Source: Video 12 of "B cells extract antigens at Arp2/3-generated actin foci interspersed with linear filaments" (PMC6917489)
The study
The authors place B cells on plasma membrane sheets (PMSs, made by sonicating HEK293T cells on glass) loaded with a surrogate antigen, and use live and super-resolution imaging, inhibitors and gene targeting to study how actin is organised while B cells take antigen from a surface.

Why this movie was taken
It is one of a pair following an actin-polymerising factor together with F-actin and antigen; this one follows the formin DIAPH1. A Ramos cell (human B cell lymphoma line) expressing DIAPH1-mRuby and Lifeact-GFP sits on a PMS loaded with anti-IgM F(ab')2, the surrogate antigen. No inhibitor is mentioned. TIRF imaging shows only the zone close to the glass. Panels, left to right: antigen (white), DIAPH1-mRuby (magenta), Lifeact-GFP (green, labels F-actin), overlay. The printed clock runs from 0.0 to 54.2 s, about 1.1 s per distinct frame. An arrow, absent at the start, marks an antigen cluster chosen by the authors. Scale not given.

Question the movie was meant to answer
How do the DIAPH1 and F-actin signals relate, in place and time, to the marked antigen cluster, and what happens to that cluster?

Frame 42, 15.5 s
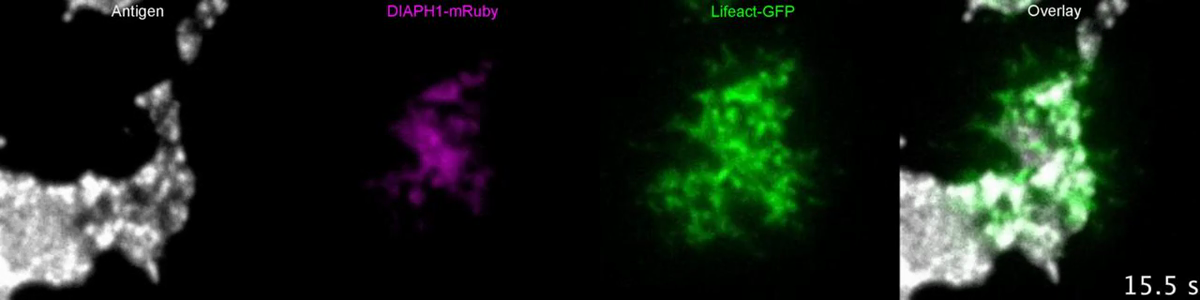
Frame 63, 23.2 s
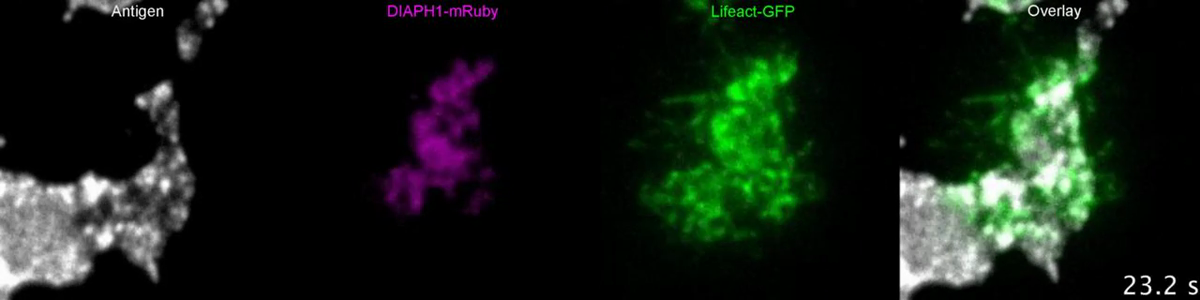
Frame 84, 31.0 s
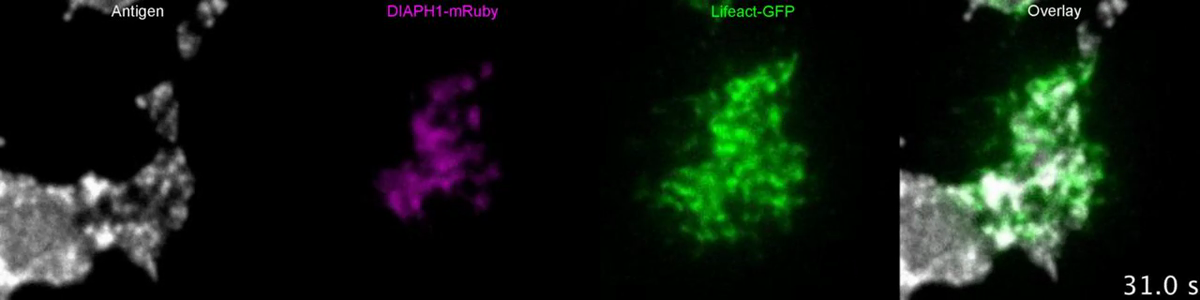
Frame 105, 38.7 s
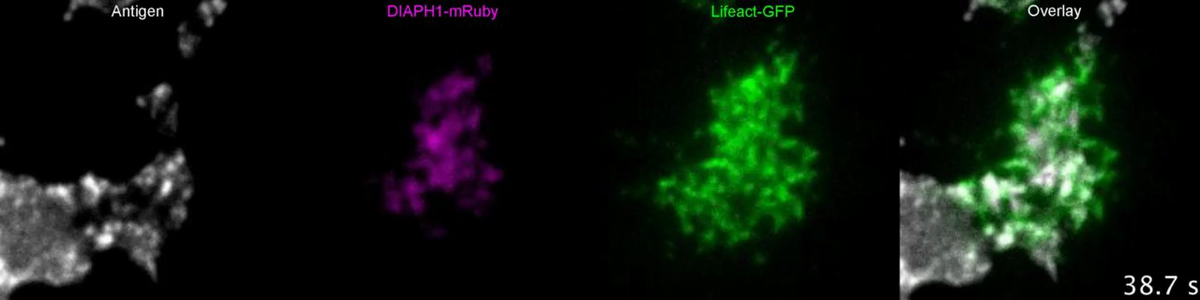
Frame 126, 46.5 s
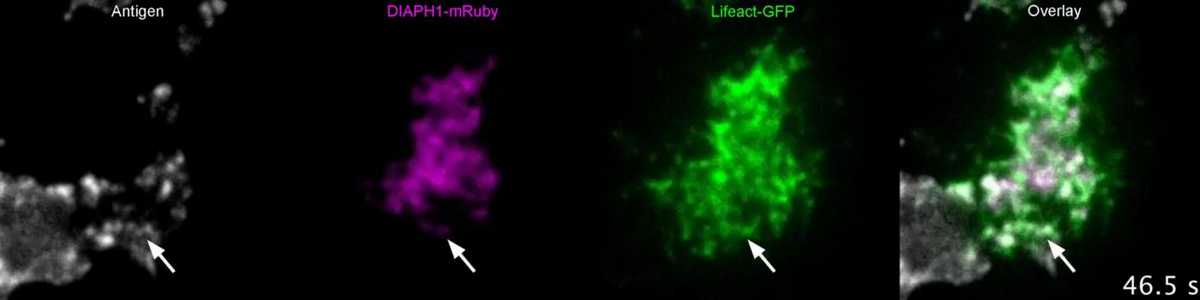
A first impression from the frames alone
The neck of the antigen-bearing sheet breaks beneath the cell, then the bead at the broken end disappears. Seen: the neck thins from about 27 s, a dark gap is present by 31.0 s, and the adjoining bead is almost gone by 38.7 s, while the notes put the loss of comparable uncovered sheet at only about a quarter to a third. A condensed F-actin focus and arc form in the adjacent centre at 20 to 23 s and disperse before the break. Established: B cells exert actomyosin force on antigen membranes. Inference: stress from the central actin may tear a weak neck, with the recoiling end taken up or curled off the glass. Tearing of the presenting membrane itself would be a different mode of antigen acquisition from plucking single clusters, but a sonicated sheet may be unusually fragile.

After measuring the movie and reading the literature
Antigen bead at a faint neck vanishes
In one cell, one antigen bead sitting on an already faint bridge of antigen-coated membrane faded faster than bleaching explains, but the movie has no membrane label and shows no sign that the membrane itself tore.

The two tests that would settle this, a lipid label on the sheet and a probe for antigen inside the cell, do not exist for this movie. The antigen channel shows antigen, not membrane, and the event is one of one, in one cell.

What is seen is a real local loss. The brightest path across the neck falls from 45 to 17.5 grey levels in one image and to 9 by 31 s. The neck patch keeps 31% over 3.3 s, when patches of equal brightness keep about 85%. Among beads, 1 of 13 under the cell vanishes in this way, and 0 of 13 in uncovered sheet.

The picture of an intact neck that thins and snaps is wrong. A dark notch is there in the first frame. The bead moves into it between about 10 and 22 s, brightening the bridge, then starts to fade one image before the bridge's sharp drop. The black gap is also exaggerated: uncovered sheet loses 36% by 31 s and 53% by 38.7 s, and about 20-27 levels are cut to black. Antigen may remain in the gap.

The predictions of a tear fare badly. The strip moves at most 0.35 pixel. F-actin at the neck is flat, and the central actin is near its peak during the loss, not already dispersed.

Some measurements also count against my own reading, that one bead is taken up or lifted (inference, about 50%). The bead is not enriched in F-actin and is poor in DIAPH1, so there is no sign of an uptake-linked actin focus. The area just below falls by 26% at the same moment, against 14% in uncovered sheet, then holds. That leaves room for lateral flow, a local height change or curling. Only one covered bead in 13 behaves so.

In the other movies, 0 of 4 show a snapping bridge in sampled frames. In the lipid-dye movies a covered gap is nearly constant in one, while in the other, holes at a covered edge widen over minutes with the strands still in place. Clipping inflates those areas, so this is a lead, not a repeat.

The paper reports cluster uptake and sheet pulling, but no tear, hole or neck in the text searched or figures viewed. Capture of presenting membrane by B cells is known, and tearing has been proposed. Membrane tearing stands at about 10%; the cause of this loss is untested.

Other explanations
1) Actin-driven tearing of the presenting membrane (about 10%). For: one-image step at the narrowest place; loss shared by both sides of the notch at 27-30 s; lipid-dark holes widen at a covered edge in Fig 6 video 2 (411 -> 1091 px at a 0.5 threshold; 162 -> 818 at 0.3). Against: no lipid label; no recoil; Lifeact flat at the neck and low at the bead; 0 of 4 other movies show a snap. The hole areas are inflated by clipping: other gaps in that movie also grow, 104 -> 193 and 11 -> 135 px.

2) Lateral flow of antigen into the sheet below (about 15%). For: the bead moves down at 10-22 s; the area below holds at about 70 while uncovered sheet falls from 126 (29.9 s) to 91 (38.7 s); bead plus below-neck signal relative to uncovered sheet is 657 at 26.6 s and 687 at 38.7 s. Against: that ratio dips to 537 at 29.9 s, during the event, when flow should conserve it; the bead stays at row 138 while fading; no track crosses. The uncovered reference is itself distorted by clipping.

3) Bleaching and display clipping alone (about 5%). For: uncovered sheet loses 83% by the end and dim pixels reach zero first. Against: 0 of 13 uncovered beads vanish; the neck falls below matched pixels. It does explain much of the blackness after 35 s.

4) Strip end curling off the glass, or a local TIRF or height change without a break (about 10%). For: neck, bead and below-neck area all dip at 27-30 s. Not separable without lipid or z data.

Remaining 10%: none of these.

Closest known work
Nearest: PMC6917489 (the source, opened). Same: antigen clusters gather and disappear under a Ramos cell on a PMS, and pulling deforms the sheet. Differs: no neck, gap or tear. What is left as new is only one bead lost at a faint bridge, in one cell.

PMC2806835 (opened, passages). Same: B cells capture antigen with presenting-cell membrane fragments, HEK donors; its introduction lists tearing of membrane fragments among proposed routes. Differs: whole-cell transfer, no live view of a sheet breaking in the passages read.

PMC12107191 (opened, passages). Same: force extraction of antigen from model membranes, TIRF. Differs: DNA tethers or bonds rupture, not the membrane.

Search openings only: PMC5986709 (myosin IIa-deficient B cells extract membrane antigen less well); PMC8589448 (the B cell's own membrane is permeabilised). PMC5223605 was tried and is not in the open collection. Natkanski et al. 2013 is known here only through the source. A search for sheet rupture or holes found no match in the openings.

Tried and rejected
Repeated frames and drift: regular and negligible. Recoil by sub-pixel registration: none. Bleaching-only from brightness-matched pixels and beads: explains much, not this loss. Local actin trigger: Lifeact flat at the neck, low at the bead. Conserved transfer to the area below: the sum dips during the event, then recovers against a clipped reference, so undecided. Repeats in lipid movies: covered gap in Fig 6 video 1 932 -> 1019 px at a 0.5 threshold; hole growth in Fig 6 video 2 confounded by clipping. Not possible with these files: lipid continuity, internalisation, covered-versus-uncovered break counts under inhibitors.

